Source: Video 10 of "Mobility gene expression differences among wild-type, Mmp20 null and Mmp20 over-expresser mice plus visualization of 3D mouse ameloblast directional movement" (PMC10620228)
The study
The authors made mice in which an Amelx promoter drives the red protein tdTomato, to label ameloblasts, the cells that form enamel. They use them to image ameloblasts in fixed and living teeth, and to compare gene expression in ameloblasts with normal, absent or excess MMP20, a tooth-specific proteinase.

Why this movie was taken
It is the cell-tracking version of Movie 9, from the live imaging part. A lower incisor from a Mmp20+/+ (normal MMP20) reporter mouse of line AT4, about 5 days old, was dissected out, held between two pipette tips in culture medium at 37 °C and viewed from the buccal side; the incisal tip is to the right. Red is tdTomato (ameloblasts); blue is Hoechst33342, a DNA stain, marking the surrounding non-ameloblast cells, which lie at the upper and lower sides. Cells of both kinds were detected by software (Aivia) and overlaid with different pseudo-colours to tell individuals apart; the lines are their tracks. Single panel, widefield fluorescence, 10× objective, one image every 10 min for 12 h; the clock is at lower right. No scale bar.

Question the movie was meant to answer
Do the tdTomato-positive cells and the surrounding Hoechst-stained cells move over 12 h, and if so, how far and in which directions?

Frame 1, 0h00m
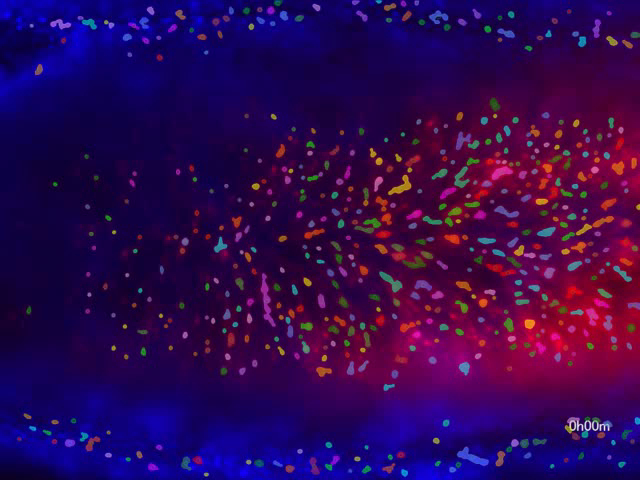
The mouse incisor grows throughout life: known work places epithelial stem cells in the cervical loop at its apical end, and their progeny become ameloblasts as they are carried toward the incisal tip. Secretory ameloblasts deposit amelogenin-rich enamel matrix, and MMP20 cleaves that matrix. In rodents, neighbouring rows of ameloblasts are thought to slide past each other as they retreat, leaving crossed enamel rods, and MMP20 has been proposed to ease this sliding by loosening cell contacts. This tooth has normal MMP20, so the movie asks what baseline movement survives in a dissected incisor, with the flanking Hoechst-stained cells as a comparison: a shift shared by both populations would suggest whole-tooth drift or growth, whereas a difference would suggest ameloblast-specific motion.

At the start, the ameloblasts form a central sheet, sparse and dim apically and denser and brighter toward the tip. This fits Amelx promoter activity and tdTomato accumulating as the cells differentiate, although the tooth's curvature and widefield blur could contribute. The non-ameloblast cells, probably other dental and surrounding soft tissue, line both flanks. Many labelled shapes fan obliquely from the midline, hinting at ordered packing, but the larger ones may be merged cells. No tracks have built up yet, so movement cannot be judged.

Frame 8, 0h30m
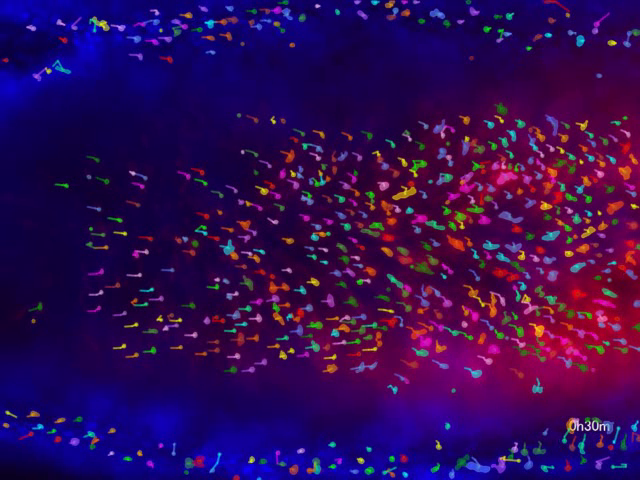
Almost the whole tooth shifts toward the incisal tip at once. In the first 10 minutes apical and lower ameloblasts jump about one marker width or slightly more, upper ones near the tip slightly less, and non-ameloblast cells of both flanks go the same way: as far on the upper apical side, less elsewhere. So sudden and shared a step is best explained by settling of the freshly mounted tooth rather than growth.

The ameloblast layer then creeps on at roughly a quarter of that pace, leaving straight, nearly parallel apical tracks. Nearer the tip, tracks bend toward the lower flank, and those in the lower half lengthen again in the last 10 minutes. Shared direction among neighbours fits cells held together by junctions; no rows are yet clearly sliding in opposite directions.

After the jump the flanks part ways. Upper apical flank cells keep moving tipward, lower apical ones nearly stop, and those near the tip drift slightly back, the lower ones also moving outward. Deformation, rotation of the curved tooth or differences in depth must therefore add to the shared shift.

One long marked shape has broken into smaller detections, supporting the earlier suspicion of merged cells rather than suggesting division.

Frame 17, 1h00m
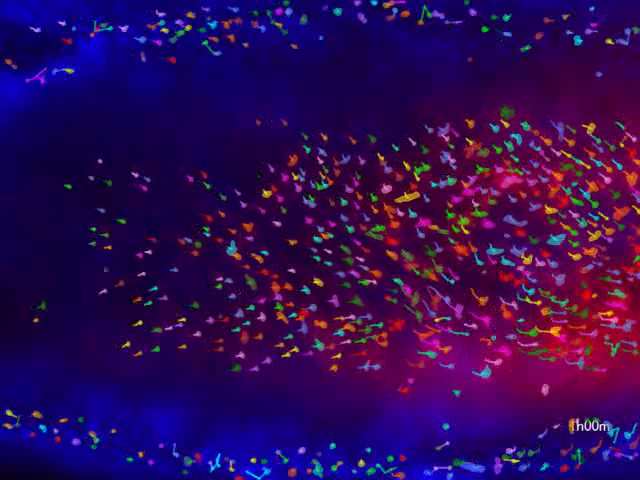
The ameloblast sheet keeps moving tipward, but its speed pattern has reversed: apical cells now creep about half to one marker width in 30 minutes, while the lower half near the tip travels farthest, some cells by about two widths. Apical tracks shorten, so the tracks evidently show recent rather than total movement. The opening jump was therefore a brief settling step, which weakens steady growth as its explanation.

Direction also varies smoothly across the sheet: upper ameloblasts move tipward and toward the midline, whereas lower apical ones tilt slightly the opposite way, and lower cells near the tip run mostly lengthwise. Such gradual change suggests a coupled layer deforming or shifting on a curved, tilting tooth, rather than rows sliding past one another.

Upper apical flank cells still drift tipward about as far as the apical ameloblasts beside them. Non-ameloblast cells near the tip instead slip slightly apically, by half to nearly one marker width, while nearby ameloblasts advance. Opposite directions at the same level exclude simple sideways drift of the whole tooth; out-of-plane rotation of tissues lying at different depths, or real slip between layers, could produce them.

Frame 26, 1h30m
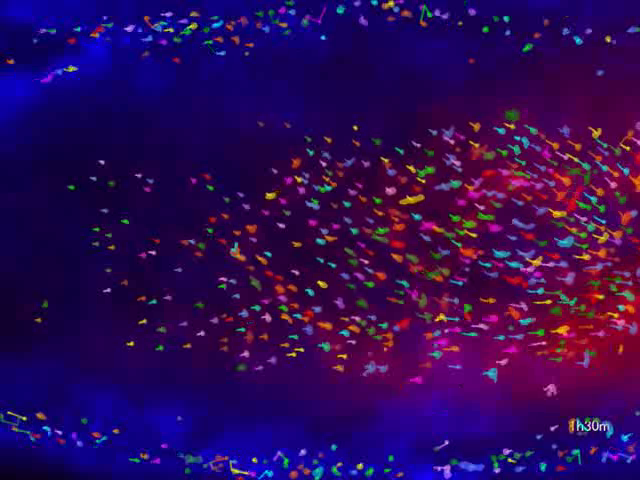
The ameloblast sheet has settled into a smooth tipward flow with a speed gradient. Apical ameloblasts advance about half a marker width, while those near the tip go roughly twice as far, most of all in the lower half. The hooked tracks there have given way to straighter ones, so recent motion is steadier, as expected if an early settling phase has largely passed.

Upper ameloblasts still angle toward the midline and lower ones run lengthwise or tilt slightly inward, so the layer converges gently. Neighbours keep pace and no row visibly slides against the next, which fits a coupled sheet that may be lengthening as it narrows, though tilting of the curved tooth could mimic this.

Among flanking non-ameloblast cells, several apical ones drift tipward about as far as nearby ameloblasts, but those near the tip hardly move. Apical movement could therefore be shared drift, whereas the excess near the tip is the better candidate for ameloblast-layer motion. Whether growth, active cell movement or tissue relaxation drives it remains unresolved.

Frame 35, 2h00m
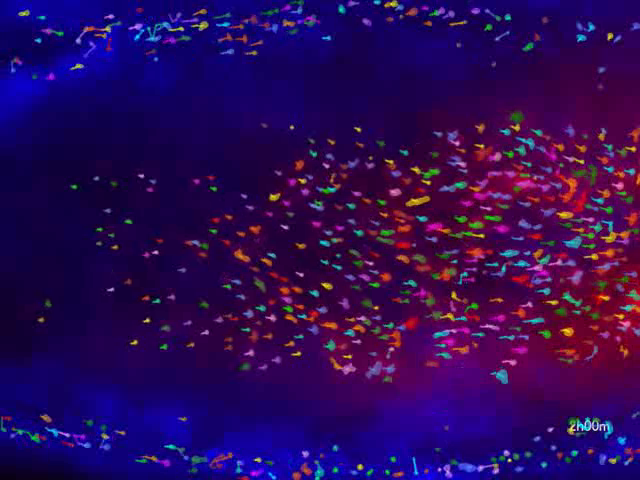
The ameloblast sheet keeps flowing tipward, but its inward convergence is fading. Upper ameloblasts near the tip hold their speed while their tracks turn closer to lengthwise than before. Apical ameloblasts still creep along, while cells in the middle and lower part near the tip move about twice as far. The speed gradient therefore persists, but the weaker convergence suggests the inward drift was probably transient settling or tilt, not steady narrowing.

Non-ameloblast cells on both apical flanks speed up together and move tipward, most of them farther than the apical ameloblasts beside them, whereas flank cells near the tip remain almost still lengthwise. The apical end of the tooth is thus shifting as a whole, with outer tissues slightly ahead, so apical ameloblast motion need not be their own. The flank must be shortening toward the tip, or rotating through depth, to move so unequally along its length.

A few abruptly bent tracks among smoothly moving neighbours are probably identity switches. Ameloblast rows still show no clear opposing movement.

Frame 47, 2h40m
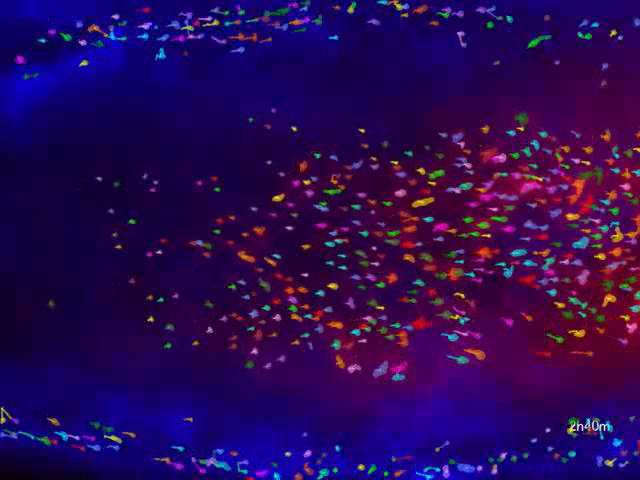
The ameloblast sheet is slowing over much of its area but keeps moving tipward, and its speed now differs mainly across the tooth. Apical and upper ameloblasts, including upper ones near the tip, advance by about one small marker width or less in 40 minutes, and most of their tracks have shortened. Ameloblasts along the lower margin toward the tip go about twice as far as the apical ones. The apical-to-tip gradient described earlier is therefore better read as a fast lower margin.

Both apical flanks keep moving tipward in aligned tracks, about twice as far as the apical ameloblasts beside them, whereas cells just beyond the fast lower margin, near the tip, drift slightly apically. Simple in-plane rotation fits this poorly. The tissues are probably shearing gradually or relaxing over the curved tooth, though rotation through depth could contribute.

Lower ameloblast markers thin out near the tip, leaving a gap, and the tdTomato signal there dims too, so software failure alone is not the cause. Cells moving on out of view or sinking out of focus is likelier than death, since survivors beside the gap move normally, but death is not excluded.

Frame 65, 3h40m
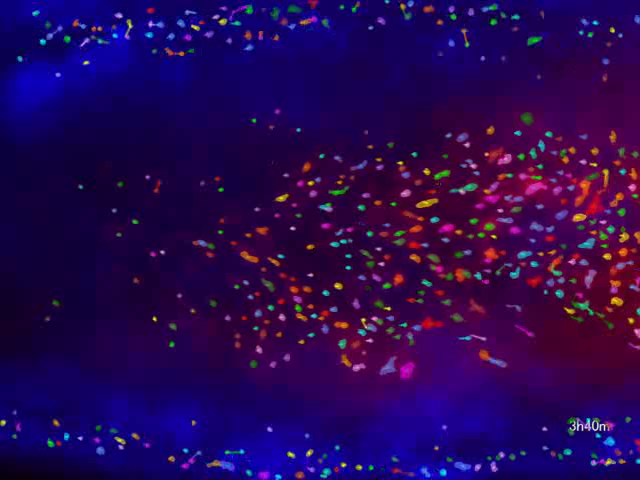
The ameloblast sheet slows by roughly a further third without stopping, and its fastest movement stays along its lower margin toward the tip. Apical, central and upper ameloblasts shift tipward by about half to one small marker width in the whole hour, and most lose their tails. Along the lower margin, ameloblasts cover one and a half times that distance or more, and several near the tip now run obliquely toward the lower flank.

The apical flanks slow over the same period, but unequally. Upper apical flank cells still travel at least as far as the ameloblasts beside them, while the lower apical flank nearly stops after about 3h. Such broadly simultaneous slowing of separate tissues suggests a shared mechanical cause, probably relaxation of the mounted tooth, rather than steady growth. Declining cell activity in culture remains possible.

The persistent lower movement could be local shear or tissue slipping around the tooth's curve. The gap there has widened as markers vanish and the tdTomato signal around them keeps fading, so cells may be leaving view or focus; death is not shown. Ameloblast rows still show no clear opposing motion.

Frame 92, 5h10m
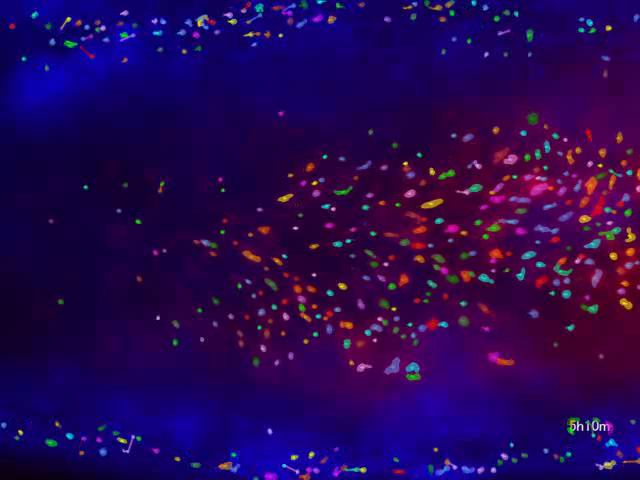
The ameloblast sheet has settled into a slow, coherent creep toward the tip. Apical, central and upper ameloblasts all advance by roughly one small marker width in 90 minutes, keeping their spacing and relative order, and the upper ones no longer converge on the midline. Such uniform motion fits a junction-coupled layer carried as one unit, with little internal rearrangement.

The few lower ameloblasts still followed near the tip move about one and a half to three marker widths, so the local shear continues, more slowly than before. Their long tracks have mostly gone by about 4h20m and the gap there keeps widening. One large marker is replaced by two abutting ones, more likely a new segmentation than a division.

Upper apical flank cells creep tipward at least as fast as the ameloblast sheet and lower apical ones nearly as fast, so most of this motion could be shared by the whole apical end. Only near the tip do ameloblasts clearly outpace the flanks, where non-ameloblast cells drift outward and advance by half a marker width or less. Residual relaxation or slow growth could both drive this creep; no ameloblast rows visibly slide in opposite directions.

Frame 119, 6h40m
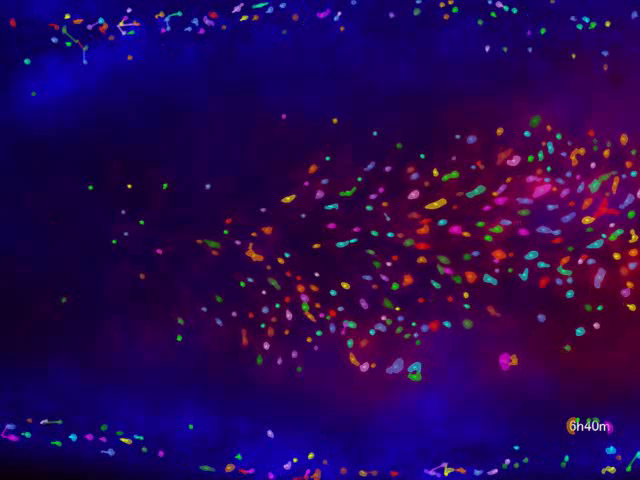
The ameloblast sheet keeps its slow tipward creep, but its lower part near the tip is still deforming. Apical, central and upper ameloblasts again advance about one small marker width or less in 90 minutes with their order intact. Several sparse lower cells near the tip cover two to three times as much, tilting toward the lower flank. They draw away from slower, more apical lower neighbours, so this region is stretching and shearing.

The apical flanks continue tipward at about the pace of the ameloblasts or somewhat faster. Near the tip, by contrast, non-ameloblast cells on the two flanks shift outward in opposite directions, with little tipward movement. Rigid drift in the image plane cannot produce that; gradual flattening, swelling or relaxation of the dissected tissue probably could, and might also pull on the lower ameloblasts, though tilt or focus change could contribute.

The paired large lower markers change their shared boundary as one shrinks and another appears, consistent with unstable segmentation. Rows still do not slide in opposite directions.

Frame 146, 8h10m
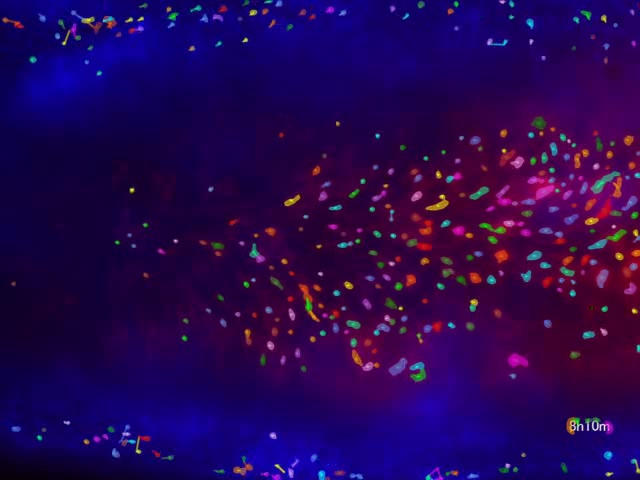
The ameloblast sheet continues its slow tipward creep with neighbour order preserved, while its lower part near the tip keeps shearing. Apical, central and upper ameloblasts again advance about one small marker width or less in 90 minutes, but the sparse lower cells near the tip go up to about twice as far and angle toward the lower flank.

The apical flanks now outpace the sheet: non-ameloblast cells there travel tipward about twice as far as the ameloblasts beside them, the upper ones also edging outward. Near the tip, cells on both flanks continue spreading outward without advancing. The lower ameloblasts nearby share that sideways drift, as expected if they are pulled along or lie on the same yielding tissue. Upper ameloblasts do not follow their flank, shifting slightly toward the midline instead. Even expansion of the whole tooth therefore fits poorly; the tissues are probably weakly coupled or lie at different depths, though slow tilt could add to this.

The paired large lower markers near the tip merge back into one by 7h20m, and a chain of lower apical detections fuses too, supporting unstable segmentation rather than division. Rows still do not slide in opposite directions.

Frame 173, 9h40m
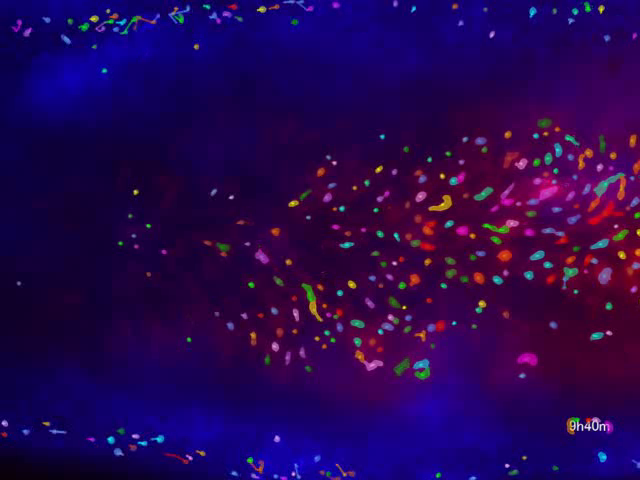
The ameloblast sheet keeps up its slow tipward creep, but its lower apical part quickens and the shear in its lower part near the tip has become almost purely lengthwise. Central and upper ameloblasts again advance about one small marker width or less in 90 minutes without changing order, while lower apical ones gain slightly more than one. Several sparse lower cells near the tip cover about twice the central distance and still draw away from their more apical lower neighbours, so the region keeps stretching.

These cells no longer angle consistently toward the lower flank; some even tilt slightly inward. Both apical flanks travel tipward about twice as far as most ameloblasts. Near the tip, upper-flank cells move outward by more than a marker width, while some on the lower flank shift slightly apically, opposite to the ameloblasts. The lower flank therefore no longer appears to drag these ameloblasts sideways; weakly coupled layers slipping or lying at different depths fit better, and slow tilt remains possible.

Markers fuse, split and change identity while neighbours stay in place, so these changes are no evidence of division. No rows visibly slide in opposite directions.

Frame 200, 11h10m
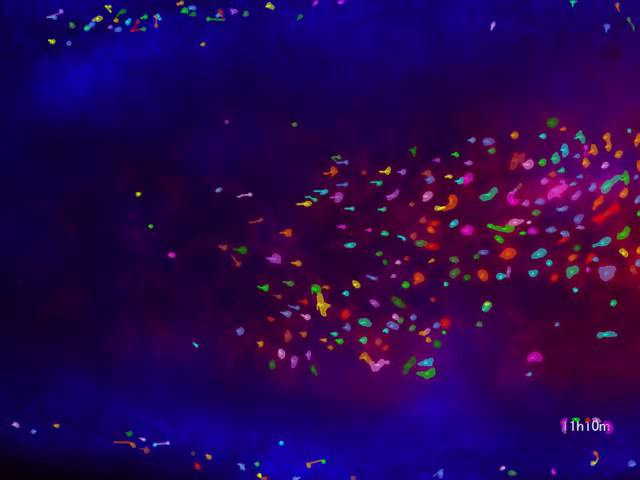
The upper apical and middle ameloblasts gradually break out of their slow creep. Their tipward speed rises from about 10h00m and peaks between 10h50m and 11h10m, leaving short parallel tracks, and many gain one to two marker widths over the interval. Ameloblasts nearer the tip in the midline gain less than one, so the upper and middle layer is shortening lengthwise, with neighbour order kept. Lower apical ameloblasts continue at their own steady pace and show no comparable burst.

This acceleration builds over about an hour, unlike the opening jump, and the flanks do not join it: both apical flanks simply keep their earlier tipward pace, and upper-flank cells near the tip keep moving outward. A shift of the whole held tooth therefore fits poorly. Local release of stored tension, tilt affecting mainly the ameloblast-bearing surface, or active movement of these cells all remain possible; growth alone would hardly accelerate so briefly and locally.

Several sparse apical detections vanish, consistent with tilt or focus change. Sparse lower ameloblasts near the tip still outpace central ones. No rows slide in opposite directions.

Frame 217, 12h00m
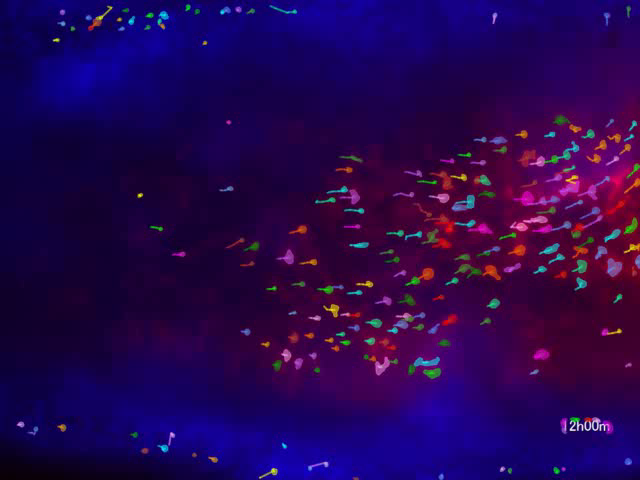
The late surge has become a sustained tipward advance that spreads through the ameloblast sheet. Upper and middle ameloblasts gain about two small marker widths in 50 minutes. Central ones nearer the tip lag until about 11h30m, then speed up and catch up, angling slightly toward the upper flank. The lengthwise shortening noted at 11h10m was therefore partly a delay, as expected if motion passes through a coupled layer.

The old shear has reversed: lower ameloblasts, including the sparse ones near the tip, now cover only about half as much. The apical flanks keep their earlier pace, also about half that of the surging cells, so they take no part in the burst. Upper-flank cells near the tip shift outward faster than before, and lower ones barely move. Rigid drift alone fits poorly; renewed relaxation or gradual tilt of the held tooth is likelier than an abrupt growth spurt.

Over 12 hours, ameloblasts moved mainly tipward, in bursts separated by slow creep. Apical flank cells moved tipward about as far, more evenly after the first hours, while flank cells near the tip made little lengthwise progress. No rows visibly slid in opposite directions, though these merged, widefield detections could miss fine sliding.

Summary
Ameloblasts, the enamel-forming cells, line the developing incisor as an epithelial sheet; in the living animal, they are carried toward the tip as the tooth grows. Here, the tdTomato-positive sheet moved mainly tipward, with neighbours usually keeping their order, as expected for cells held together by junctions. An opening jump in the first 10 minutes was shared by the flanking tissues, so it was probably settling of the mounted tooth. The sheet then flowed tipward, fastest near the tip in its lower half, with upper and lower ameloblasts converging on the midline until about 2h. It slowed through 3h40m to a creep of about one small marker width per 90 minutes, while the lower region near the tip stretched. From about 10h00m upper apical and middle ameloblasts accelerated, and by 11h30m to 12h the central ones nearer the tip caught up, while lower ones lagged. Non-ameloblast cells on both apical flanks also travelled tipward, about as far as the ameloblasts; those near the tip did not. Fusing and splitting markers gave no evidence of division.

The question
Largely answered in relative terms. Both populations move. The 32 ameloblasts followed through all 12 hours advance tipward by about a tenth of the visible tooth length, roughly twelve small marker widths; about two-fifths of this falls in the first 90 minutes and the last 70. Non-ameloblast cells of the apical flanks cover a similar distance tipward, mostly without a late surge. Near the tip they make little net lengthwise progress, slipping slightly apically at times, and the upper ones move outward by several marker widths. Ameloblast-specific forward motion is therefore clear only near the tip; apically it could be shared drift or deformation of the whole tissue. Distances in micrometres cannot be given without a scale bar, and growth cannot be separated from relaxation or tilt. In adult incisor explants imaged in three dimensions, some ameloblast clusters moved in opposite directions away from a central axis (PMC12864829). Here no followed neighbours separated sideways by as much as one marker width within windows of three to four and a half hours, but finer sliding could be missed.

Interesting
First, the ameloblast sheet narrows. Between 0h00 and 8h10, upper and lower apical ameloblasts come closer by about one-seventh, although few upper ones could be followed. This could reflect relaxing tension or the curved tooth rolling; I am moderately sure of the narrowing, not the cause. Volumetric imaging with fixed reference beads would separate these, and myosin inhibition would test for active contraction.

Second, the late surge starts in upper apical and middle ameloblasts, reaches those nearer the tip later, and is not joined by the apical flanks. Strain may pass through a coupled layer, or the tooth may have tilted gradually; a shift of the whole tooth fits poorly. I am fairly sure of the delay, unsure of its origin. Repeated mounts with beads on the tooth, and weakened cell adhesion, would test this.

Third, ameloblast detections fall by more than half, most in the apical region and the lower region near the tip. Apically the cells blur while mean tdTomato signal falls only slightly, and flank nuclei blur too, so loss of focus is the likeliest cause. In the lower region near the tip, tdTomato signal itself halves by 3h40m while other regions dim much less, so uniform bleaching does not explain it: cells probably moved out of view or deeper, or lost reporter or died. Refocused end-point stacks, a death dye and fewer exposures would distinguish these.

